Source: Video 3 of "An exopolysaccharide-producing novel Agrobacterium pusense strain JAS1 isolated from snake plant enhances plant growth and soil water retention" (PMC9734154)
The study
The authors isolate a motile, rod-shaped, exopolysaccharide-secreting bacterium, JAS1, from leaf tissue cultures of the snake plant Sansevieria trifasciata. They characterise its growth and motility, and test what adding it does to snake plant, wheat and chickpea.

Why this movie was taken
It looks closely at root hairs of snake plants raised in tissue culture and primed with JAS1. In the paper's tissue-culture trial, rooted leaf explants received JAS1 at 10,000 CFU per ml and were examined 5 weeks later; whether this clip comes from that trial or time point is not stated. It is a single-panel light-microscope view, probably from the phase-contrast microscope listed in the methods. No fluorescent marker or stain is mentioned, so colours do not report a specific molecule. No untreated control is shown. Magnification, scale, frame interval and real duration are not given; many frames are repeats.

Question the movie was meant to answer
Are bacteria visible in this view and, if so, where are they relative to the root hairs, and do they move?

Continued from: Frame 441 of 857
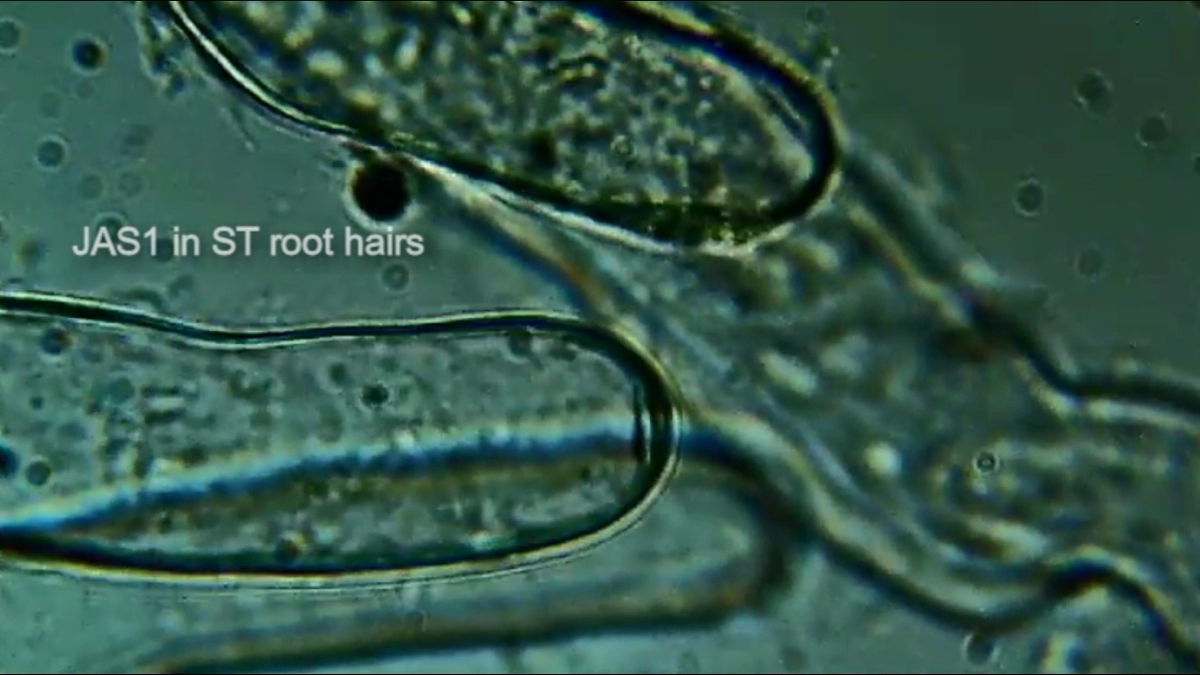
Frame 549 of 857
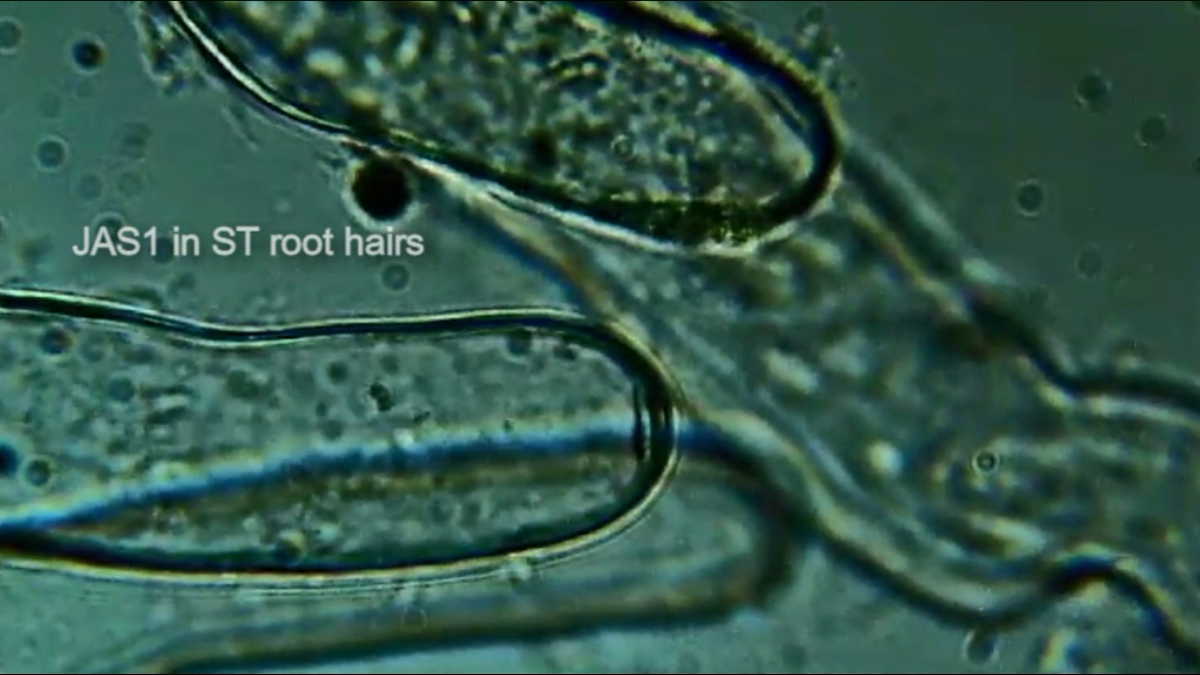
A small bright body now stays at the lower wall of the middle root hair, probably held loosely by mucilage, polysaccharide or simple stickiness. The bright spot seen just inside the wall vanishes early; soon a bright body stands on the wall line a little nearer the tip, barely moves through most of the interval while grains nearby keep rearranging, and finally slides to just outside the wall. JAS1 cells attached reversibly, or tethered and pivoting, would fit; so would a stuck particle, because the body has no clear rod shape.

If the two bright bodies are one, it crossed an intact wall's outline from inside to outside, so it more probably lies above or below the hair than within it. That match is only provisional.

Within the outline, the dark material over the fixed ring changes from compact to elongated, and small dark grains become distinct where the lowest hair's edge crosses the middle hair. The stirring again stops at the middle hair's wall, while the upper hair's granules and the fluid are nearly still, which supports grains held inside this one hair. There is no shared streaming or sustained swim, so these grains cannot be called JAS1.

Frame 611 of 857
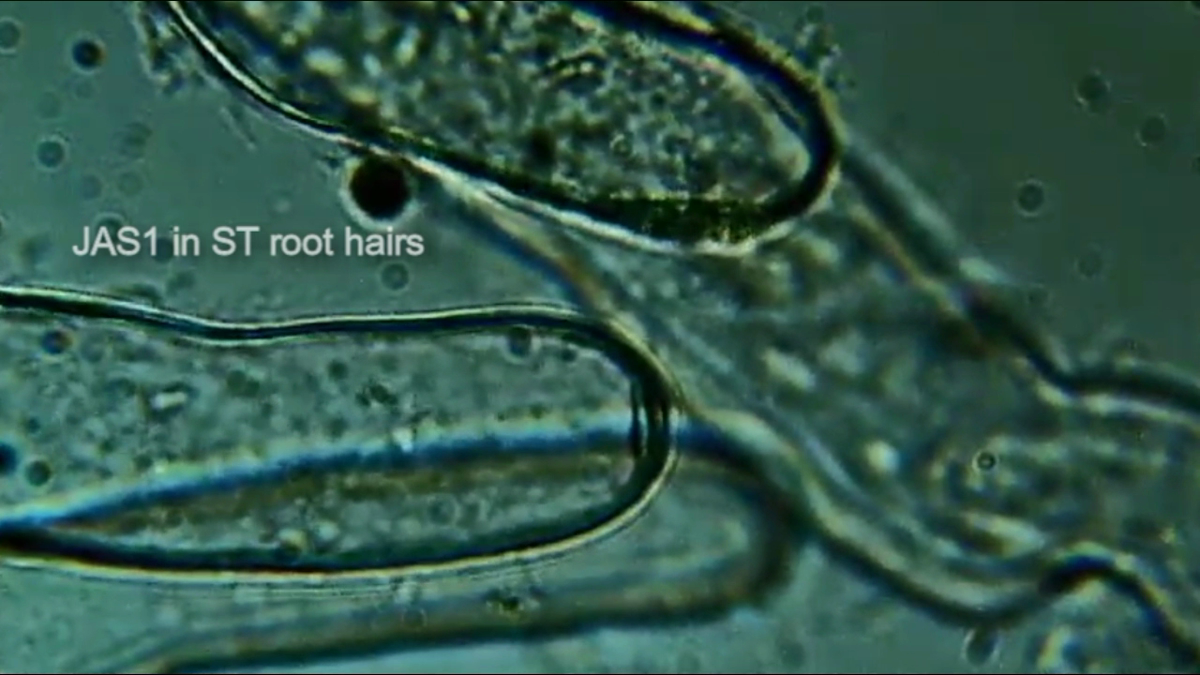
The small bright body leaves the lower wall of the middle root hair, so its hold there was reversible. Between the middle hair's wall and the lowest hair's lower edge it resolves into several bright lobes that stay together, then overlaps that blurred edge by mid-interval and remains there as a dark patch with bright specks. The walls barely move, so the tissue did not carry it. Its change from bright to dark could reflect a new focal depth or turning.

This returns the cluster to the place and appearance it had before it left the lowest hair's edge, so one clump has probably shuttled between the two positions. A few JAS1 cells held together by exopolysaccharide would fit, but so would loose debris drifting or on a flexible tether; joint movement does not show swimming. In *Agrobacterium*, binding by the polar adhesive polysaccharide appears irreversible, whereas cells lacking it and cellulose wash off (PMC4046570), so this loose contact is not the firm kind.

The lobes stay sharper than the lowest hair's wall, so the cluster may only overlap that hair. It is the most mobile material in view, while grains inside the middle hair's outline only rearrange locally.

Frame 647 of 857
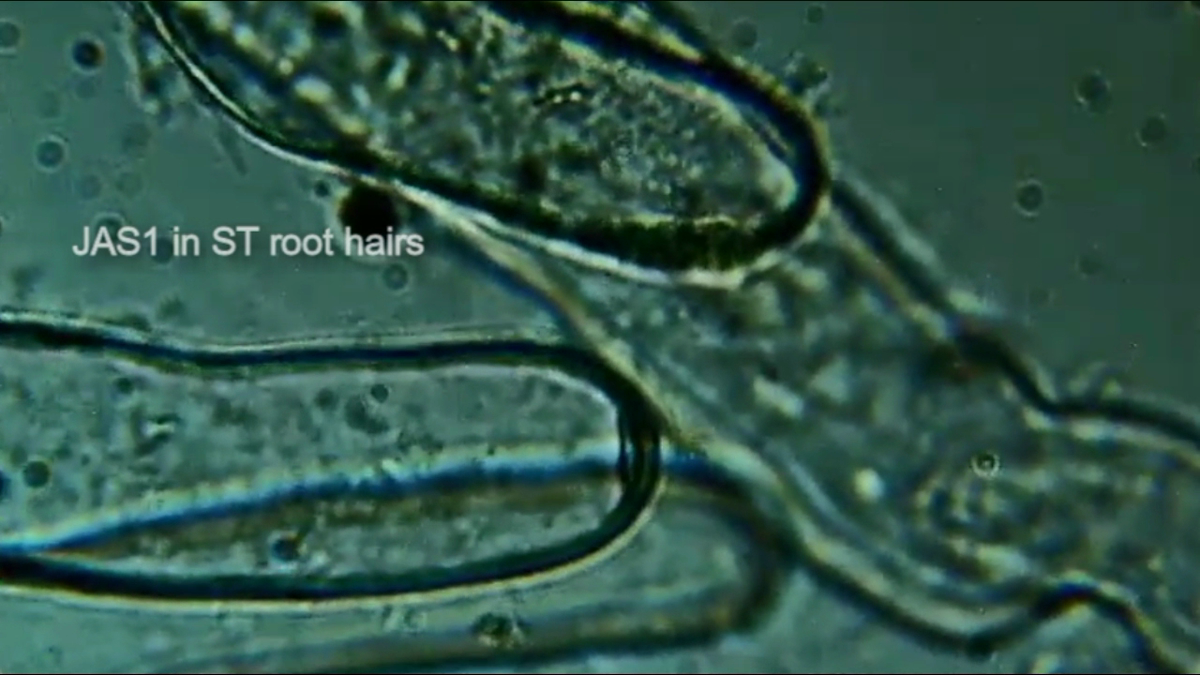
The root hairs are carried sideways and slightly toward their bases together, slowly at first and faster later, without changing shape, so the tissue or mount moved rather than the cells growing. Wall contrast also changes, suggesting a small shift in focus.

This passive movement works as a test of attachment. In the middle hair, the dark grains leave the fixed ringed spot behind and travel with the hair, closely matching its shift, as does the bright elongated body farther back. The grains were therefore only overlapping the ring. They probably lie in the hair's contents or on its surface, though co-moving fluid could also carry them; their identity as JAS1 or organelles remains open.

The lobed cluster also moves with the hairs by a roughly similar amount, which fits a new, at least temporary, hold or fluid moving along with the tissue. Bacteria in exopolysaccharide or sticky debris would fit. No body makes a sustained swim of its own here, so JAS1 motility remains unproven.

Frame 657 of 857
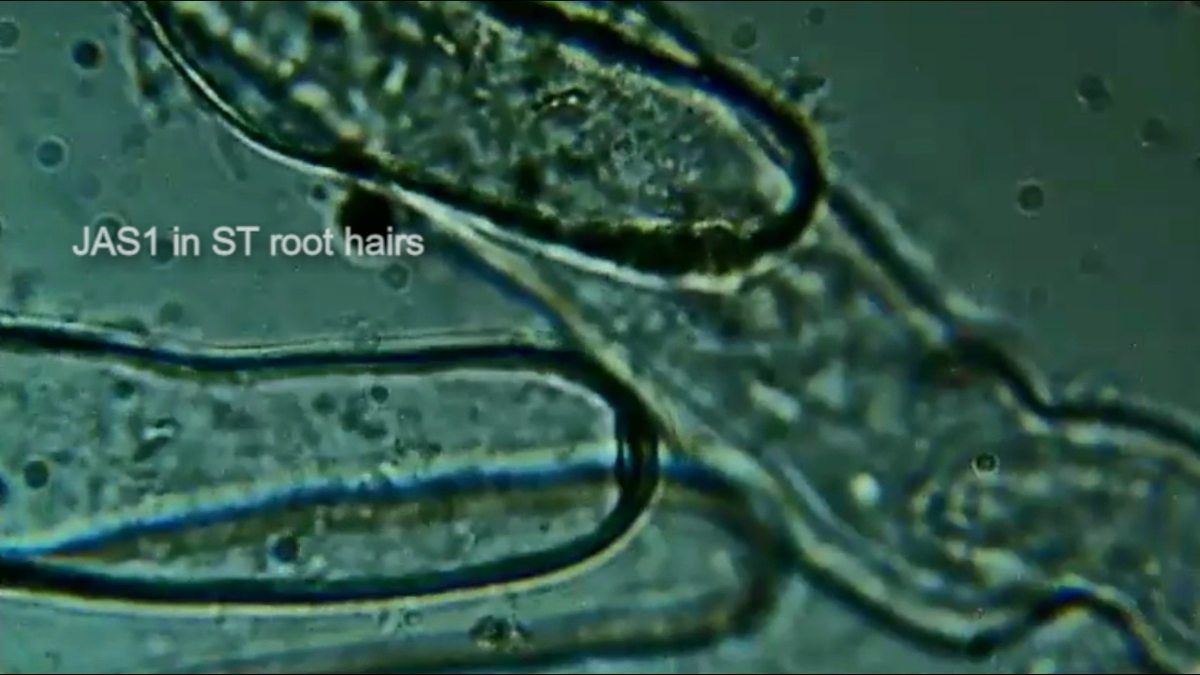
The root hairs are carried on in the same direction, sideways and slightly toward their bases, in one image step about as large as those before it, so the passive displacement of the tissue or mount is continuing. Both rounded tips and the overlapping hair shift together without changing shape, while the ringed spots stay put, so no cell has grown or retracted.

Inside the middle hair's outline, the fine grains move with the hair and change little beyond a slight local rearrangement. The elongated body farther back keeps its place in the hair but looks darker, with less of its bright core. A JAS1 rod or an organelle tilting could do this, but wall contrast changes across the hairs too, so a slight change of focus could explain it without any movement of the body.

The lobed cluster keeps its place beside the lowest hair, consistent with continued loose contact. No body swims independently, and so short a stretch cannot show that JAS1 is non-motile or that streaming has stopped.

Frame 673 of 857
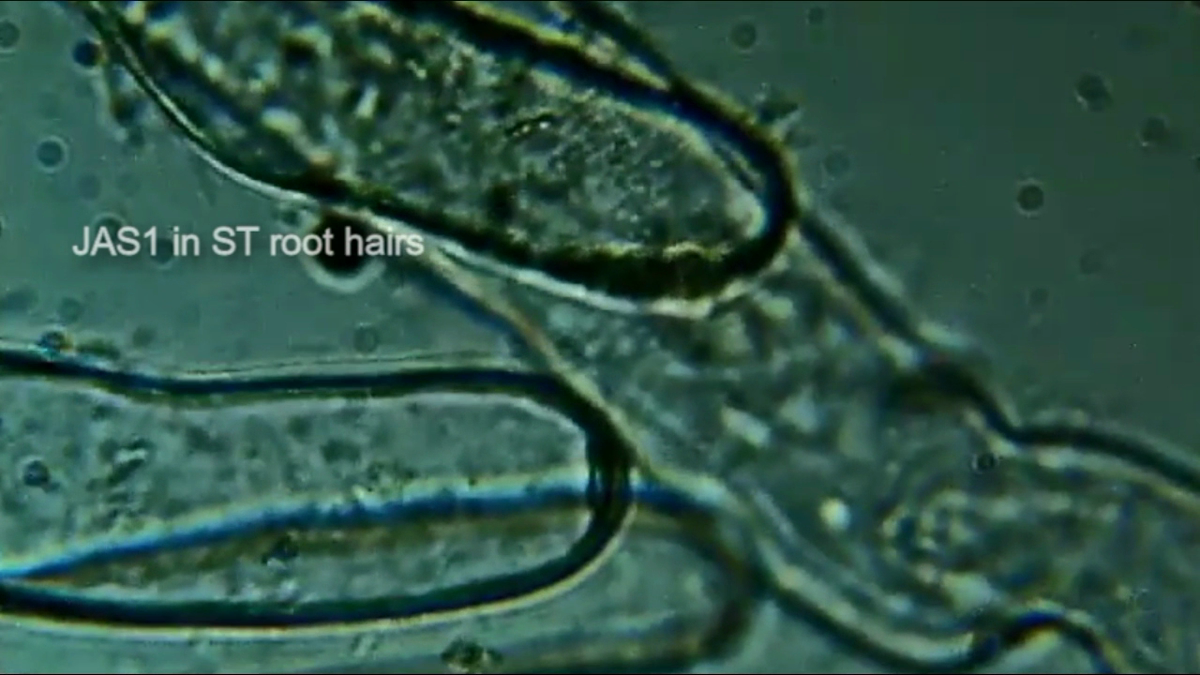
The root hairs are carried passively much faster, obliquely sideways and toward their bases, with both tips, the overlapping hair and its bright globule shifting together without changing shape. The steps grow to about three times the earlier ones, then ease a little. The ringed spots stay put, so the tissue is sliding, not the view.

The lobed cluster travels with the hairs by nearly the same amount, and the round dark body keeps its place beside the upper hair. Adhesion would fit, perhaps through mucilage or bacterial polysaccharide, although fluid moving with the tissue could also carry them. Such fluid movement is likely: as the shift speeds up, two blurred dark bodies show briefly in the fluid beside the middle hair's upper wall, near its base, and are gone in the next image. They may be one body caught twice.

In the middle hair, fine specks near the lower wall are carried onto a fixed ring. The elongated body farther back stays distinct and travels with the hair through all this, so it is lodged in or on the cell rather than swimming.

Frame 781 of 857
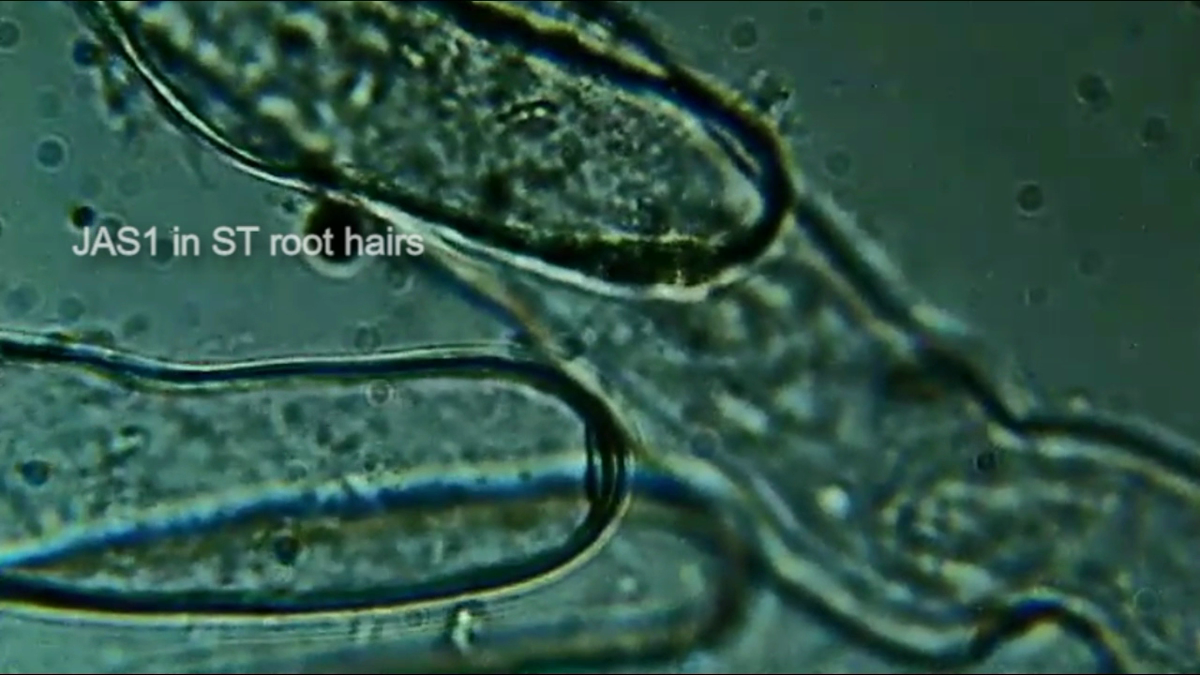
A dark body now crosses the open fluid between the upper and middle root hairs, probably carried by currents. It appears near the middle hair's upper side, moves about two of its own lengths per image step toward the upper hair's base, turns back a little toward the tips, then drifts on more slowly. The hairs themselves slide slightly toward their bases during the fast stretch and reverse just when the body turns back. A second, bright body, over the blurred lowest hair, makes the same turn: toward the tips, then back toward the base. Two separated bodies and the tissue turning together point to moving fluid under the coverslip rather than swimming, although JAS1 swimming within that flow is not excluded. The dark body is about a tenth of the middle hair's width, with no rod shape.

The cluster changes early from a broad dark patch to a narrow body, then brightens. It leaves the lowest hair's lower edge, and its upper end comes close to the middle hair's lower wall, farther than the hairs' own shift accounts for. A clump pivoting on a sticky contact would fit, as would loose debris swaying in the same flow.

Grains inside the middle hair show no comparable travel, as expected if its wall shelters them from the flow.

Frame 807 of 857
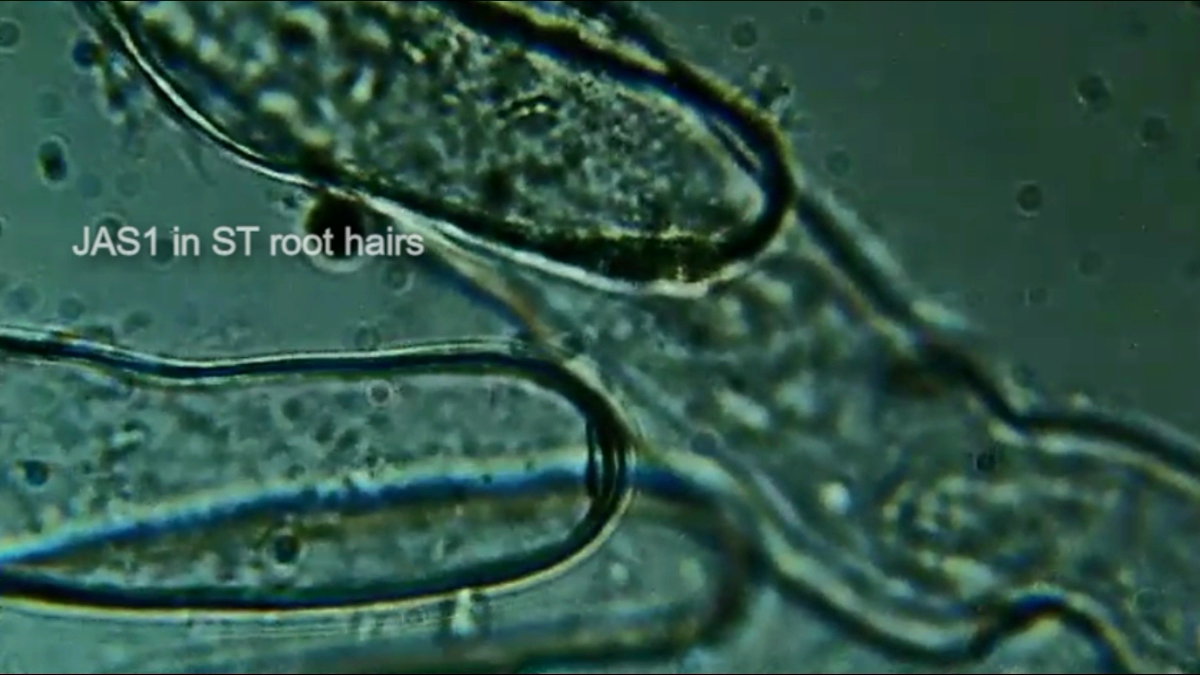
The dark body in the open fluid keeps drifting away from the middle root hair toward the upper hair's base, two image steps of about its own length and then a shorter one that leaves it overlapping a fixed ringed spot. The hairs also slide very slightly toward the upper hair's side, and the bright body over the lowest hair moves in that general direction as well. A shared current therefore explains the travel better than swimming, even though the bodies move much farther than the tissue. Overlap with the ring makes the dark body look two-lobed, so this cannot be read as a rod or a dividing cell.

Within the middle hair's outline, a few elongated dark grains stand out more clearly near mid-length but show no common flow, suggesting local movement through focus or a small focal change. The cluster has now reached the middle hair's lower wall, pale and broad, and no longer overlies the lowest hair's lower edge, so its contact there was temporary. The travelling bodies lie outside the middle hair, and entry by JAS1 is not shown.

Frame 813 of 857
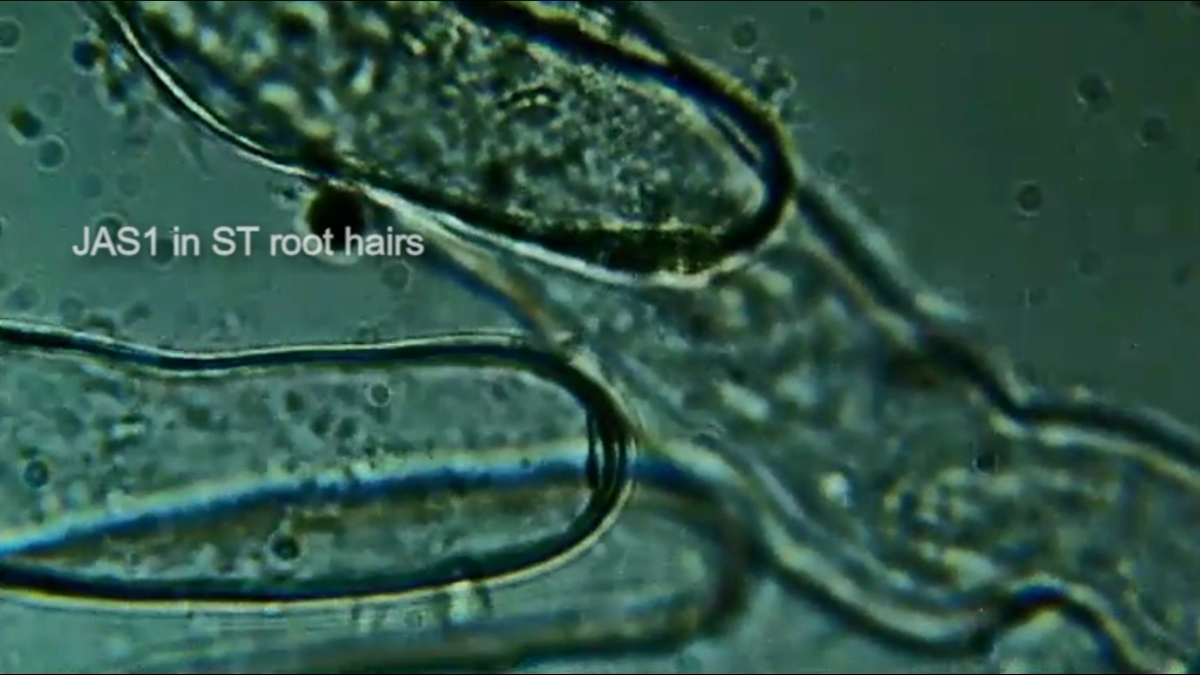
The dark body in the open fluid speeds up again, passing beyond the fixed ringed spot and farther from the middle root hair. It separates from the ring, leaving the ring's outline whole and confirming that the two-lobed look came from overlap. Its slower spell had been only a slowing, not a stop.

All the hairs shift toward the upper hair's side at the same moment, faster than in the preceding steps, and the bright body over the lowest hair also speeds up in the same direction. The bodies travel several times farther than the tissue, so they are not simply stuck to it, but the shared timing and direction fit one surge of fluid moving everything. Swimming by a JAS1 cell is not needed to explain it, though it cannot be excluded.

The cluster lies against the middle hair's lower wall and follows it, with a darker part beside its bright one, as a loosely held clump might. Dark grains in the middle hair are carried with it and otherwise barely rearrange, so entry remains unproven.

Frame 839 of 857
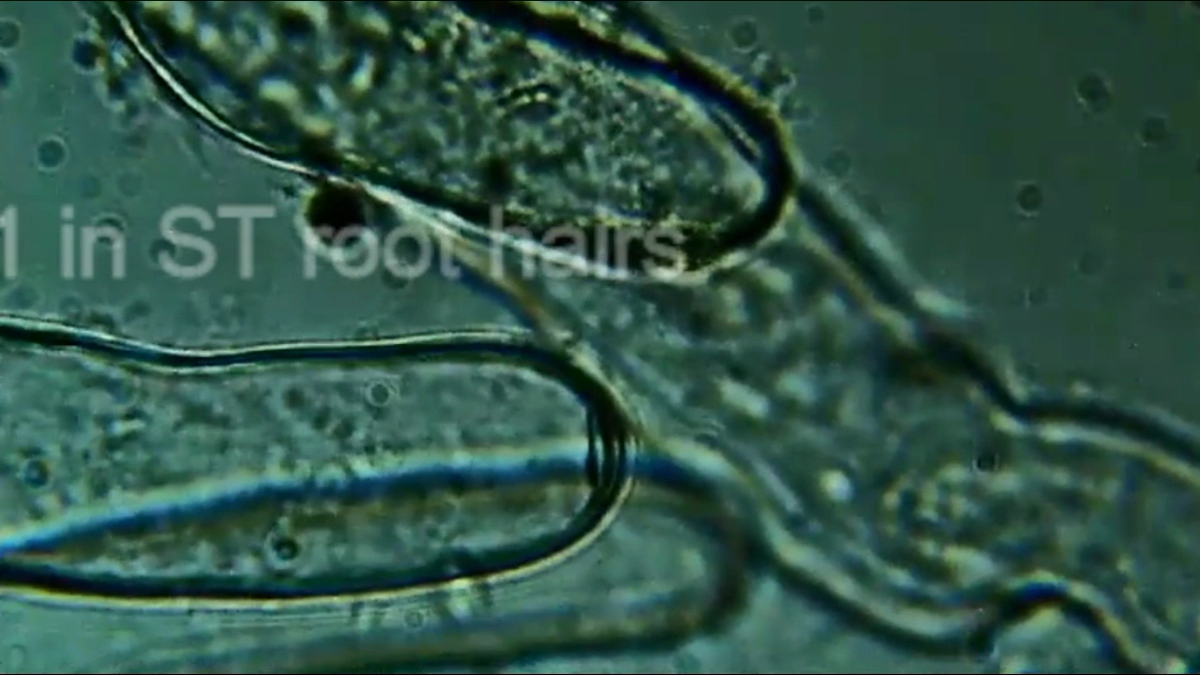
The dark body that had been drifting through the open fluid reaches the border of the view and almost leaves it. It slips mostly out of the field early, edges back a little, and by the end only a sliver remains at the border. A body carried by fluid that surges and then slackens would behave like this; the hairs make one small shift and then nearly stop over the same stretch. The ringed spot it passed remains, which confirms that the two were separate. The bright body over the lowest hair is no longer visible, so it has moved over the middle hair's wall, where it would be hard to see, or left focus.

The cluster stays at the middle hair's lower wall with its bright and dark parts little changed, consistent with loose contact. The dark grains in the middle hair barely rearrange, but few new images fall in this stretch, so it says nothing about JAS1 motility or cytoplasmic streaming. The bodies that travel farthest are outside the middle hair; entry by JAS1 remains unproven.

